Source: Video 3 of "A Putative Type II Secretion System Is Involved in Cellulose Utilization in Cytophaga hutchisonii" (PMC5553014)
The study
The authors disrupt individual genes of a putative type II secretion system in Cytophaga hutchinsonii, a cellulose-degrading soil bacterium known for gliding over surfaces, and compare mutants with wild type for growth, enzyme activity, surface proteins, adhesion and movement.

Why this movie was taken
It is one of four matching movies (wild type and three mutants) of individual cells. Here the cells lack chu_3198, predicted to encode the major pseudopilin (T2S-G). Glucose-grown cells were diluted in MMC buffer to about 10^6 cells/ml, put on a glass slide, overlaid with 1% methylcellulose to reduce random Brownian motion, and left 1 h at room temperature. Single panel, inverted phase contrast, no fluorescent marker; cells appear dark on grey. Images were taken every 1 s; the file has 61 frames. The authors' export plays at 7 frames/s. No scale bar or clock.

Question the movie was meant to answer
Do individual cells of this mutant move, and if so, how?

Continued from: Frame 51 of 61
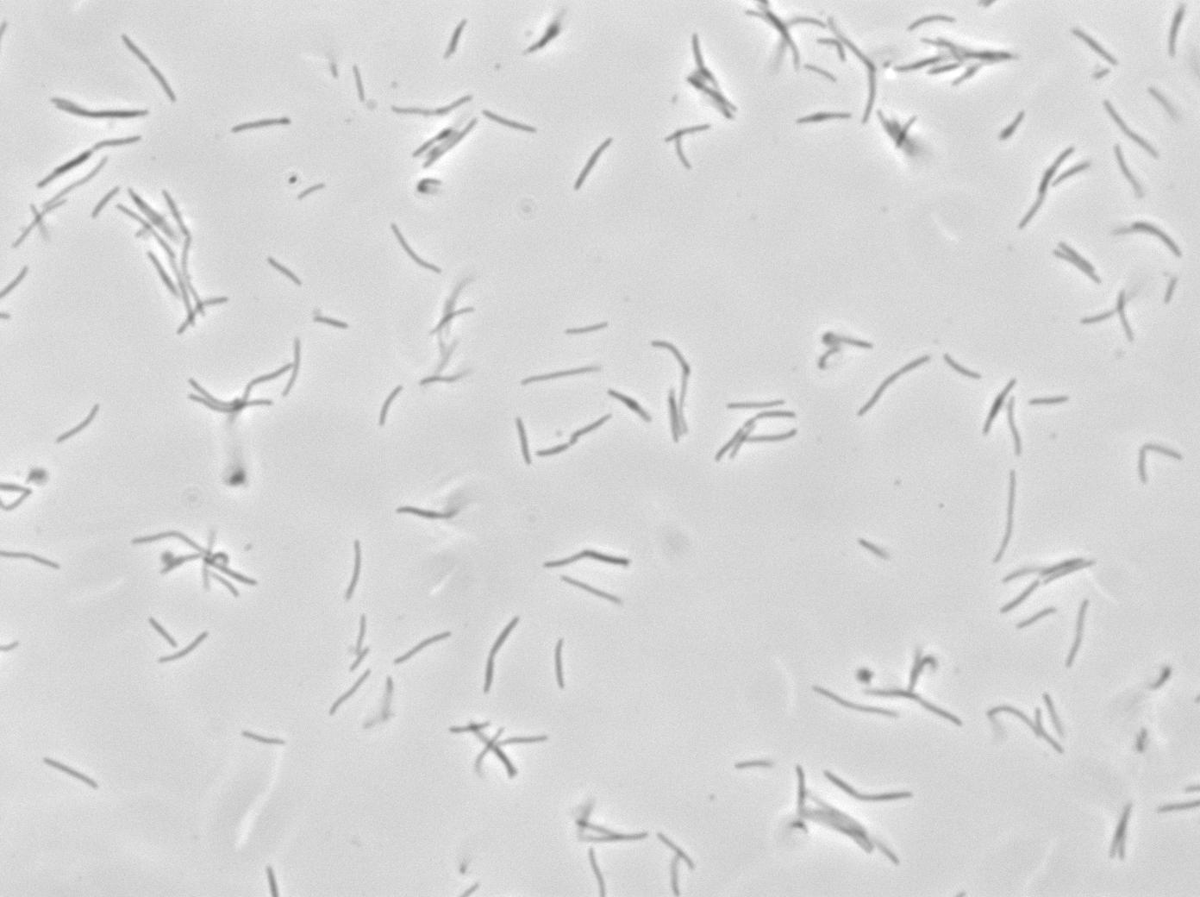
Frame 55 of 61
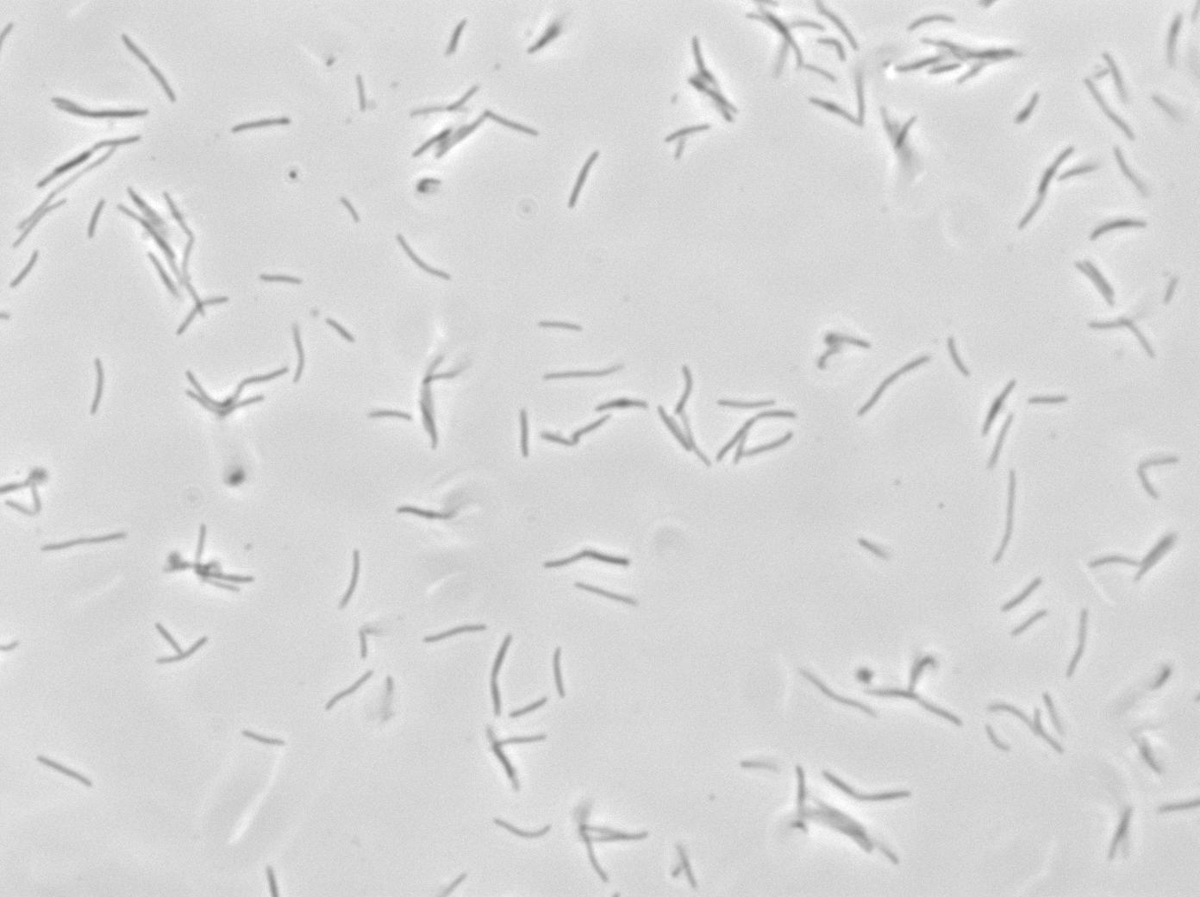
Gliding cells pull out of clusters along their own long axes, so adhesion between cells still yields to whatever drives them over the glass. Below the Y-shaped group's raised knob, a long bent rod withdraws from a knotted cluster, straightens and glides about a body length clear within four seconds. At the bottom, two rods leave another cluster in opposite directions. The one heading away from its neighbours bends into an arc, while the other stops beside a curved rod. Separate departures favour individual propulsion over a cluster being pushed apart.

Near the centre, a hooked rod draws its bend straight and slides lengthwise past the pair beneath it. To the left of it, blurred, tilted cells collapse together within a second; one body then sharpens and slides onward, probably as more of it regains contact with the glass. A nearby rod swings through a wide angle and meets this group tip-first.

The cell standing near the L-shaped pair is still a compact spot, now held on end for more than ten seconds. Below it, the short rod beside the unchanging dark dot glides off by more than a body length. Several flat rods still hold position.

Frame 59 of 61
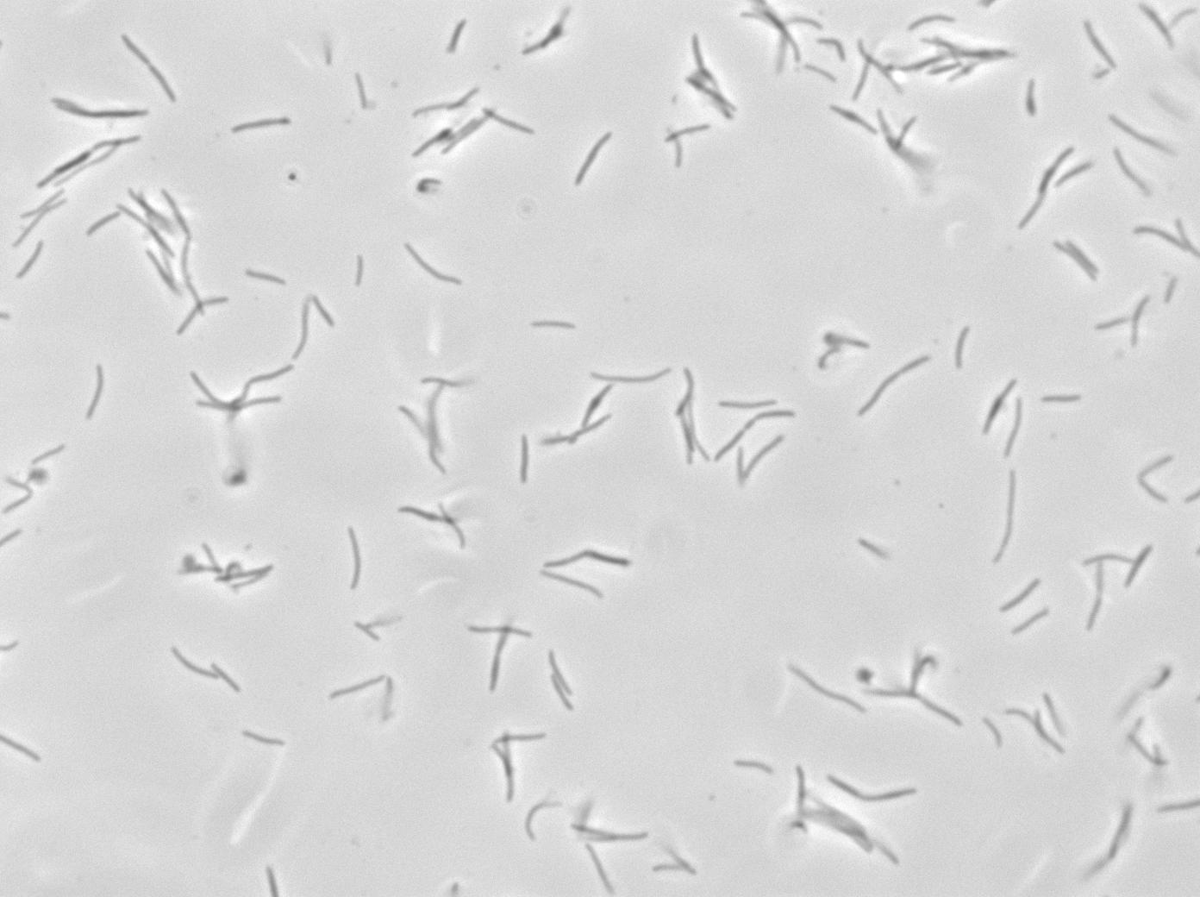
Contact with another cell does not necessarily stop or steer a gliding cell. Near the centre, one rod slides lengthwise out of the blurred upright group, bridges the gap to a half-tilted pair within two seconds, then passes across it and emerges beyond while the pair barely moves. As at the Y-shaped junction, its grip on the glass probably outpulls any adhesion between the cells. A short rod nearby turns and attaches to the group it left.

Other contacts hold or slide. Below, a rod glides until it touches an upright neighbour's tip, stays in an L for about two seconds, then advances over it into a T. To the left, two rods fold side by side and slide out almost end to end, while a chain that forms above holds for three seconds.

Two isolated rods at the left edge glide about a body length on steady headings. The cell standing near the L-shaped pair tips partly over: its spot draws out into a streak that is sharp at one end and blurred at the other, so it is probably held at the sharp pole. Several flat rods still hold position, so motility remains uneven.

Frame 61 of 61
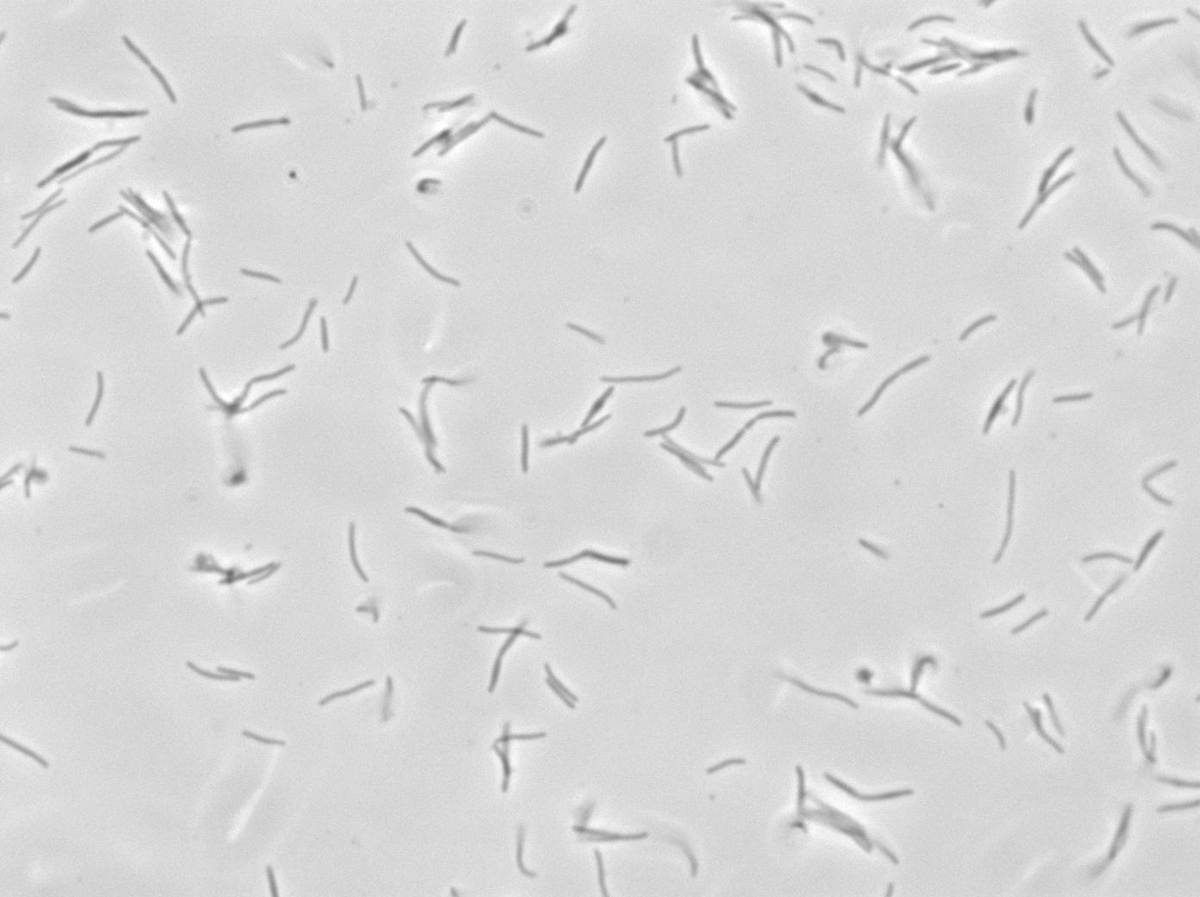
Gliding continues to the last frame, and contacts still yield to it. The rod that had passed across the half-tilted pair near the centre pulls its rear free and ends fully clear, while the pair hardly moves, so that contact was passing adhesion. At the left edge, a rod leaves its raised neighbour and glides about a body length. A hooked rod near the bottom opens through an S and runs out nearly straight with a new bend at its leading end, again as if driven along its flexible body. The small Y of cells left of centre collapses into a blurred knot, probably by tilting off the glass.

The cell leaning off the glass near the L-shaped pair swings its blurred end to a new angle while its sharp end stays put, as if pivoting on one attached pole, and several flat rods have not moved. If this is the chu_3198 mutant, individual cells can glide, turn and exchange partners over a minute without the pseudopilin. Whether fewer or slower cells move than in wild type needs the matching movie.

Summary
*Cytophaga hutchinsonii* glides without flagella, and the movie fits each cell pulling on the glass through its own surface adhesion. In related Bacteroidetes, a proton-powered motor moves adhesins along the cell; *C. hutchinsonii* itself needs components of the type IX secretion system for gliding (PMC7906972), but neither motor nor adhesin is visible here. From the first second, isolated rods advanced along their long axes in different directions while neighbours stayed put, and gliding lasted the full 60 s.

Cells joined, slid along and left one another within seconds (about 5–19 s). Isolated cells turned by bending the front and drawing the body through a hook or hairpin (about 20–28 s). One circled at about 29–33 s, then ran out straighter by 37 s. Straight rods also shuttled back and forth along their axes throughout. At about 42 s a rod near the upper left reared onto one end and stayed foreshortened to the end of the movie, leaning and pivoting about one pole. Several flat rods never moved.

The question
Individual cells do move, and the movie shows this clearly. Isolated rods covered typically about a fifth of a body length per second while moving, with rare steps above half, and more than nine in ten of the larger steps lay close to the long axis. They pause, bend, pivot and often reverse: about four in ten pairs of successive larger steps changed direction. Net travel still built up, to about two and a half body lengths in a minute for one rod. Frames 1–6 separate gliding from flow or Brownian motion, frames 25–34 show turning, and 44–51 show a rod gliding through a junction.

How they move is answered partly: the pattern implies self-propulsion, but does not identify the machinery. If this is the chu_3198 mutant, its pseudopilin is not required for individual gliding. In the matching movie numbered as wild type, isolated rods moved at nearly the same speed (0.21 against 0.20 body lengths per second) and reversed about as often. Lasting immobility took up more of the isolated-rod record here (about 31% against 13%), but this is one, more crowded field against one, so it does not establish a strain difference.

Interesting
1. Some flat rods stay fixed for the whole minute beside gliding cells. They could be firmly stuck, de-energised or dead. The immobility is certain, its cause unknown. Viability or membrane-potential dyes, longer recordings and gentle flow would separate these, with replicate wild-type fields as control.

2. Cells change direction both by hairpin turns and by backing up. One rod glided almost two body lengths one way in about 22 s, paused for roughly 10 s while one end blurred, then returned along its path. The hairpins suggest drive spread along a flexible body with a gripping front; the reversals suggest that the direction of pull can switch, or that adhesions pulling opposite ways take turns. In *Flavobacterium johnsoniae*, cells on soft agar without glucose also move back and forth about a point (PMC7807042). I am confident of the paths, less so of the mechanism. Labelled adhesins or surface-bound beads, with faster TIRF or interference reflection imaging of glass contacts, could test it.

3. Contacts between cells slide and release, and rods cross neighbours that barely move. Cell-to-cell adhesion is probably weaker than traction on glass, although crossing cells might lie at different heights. Confocal imaging of membrane-dyed cells would check for real contact; optical tweezers or altered surface coatings could compare the two forces.

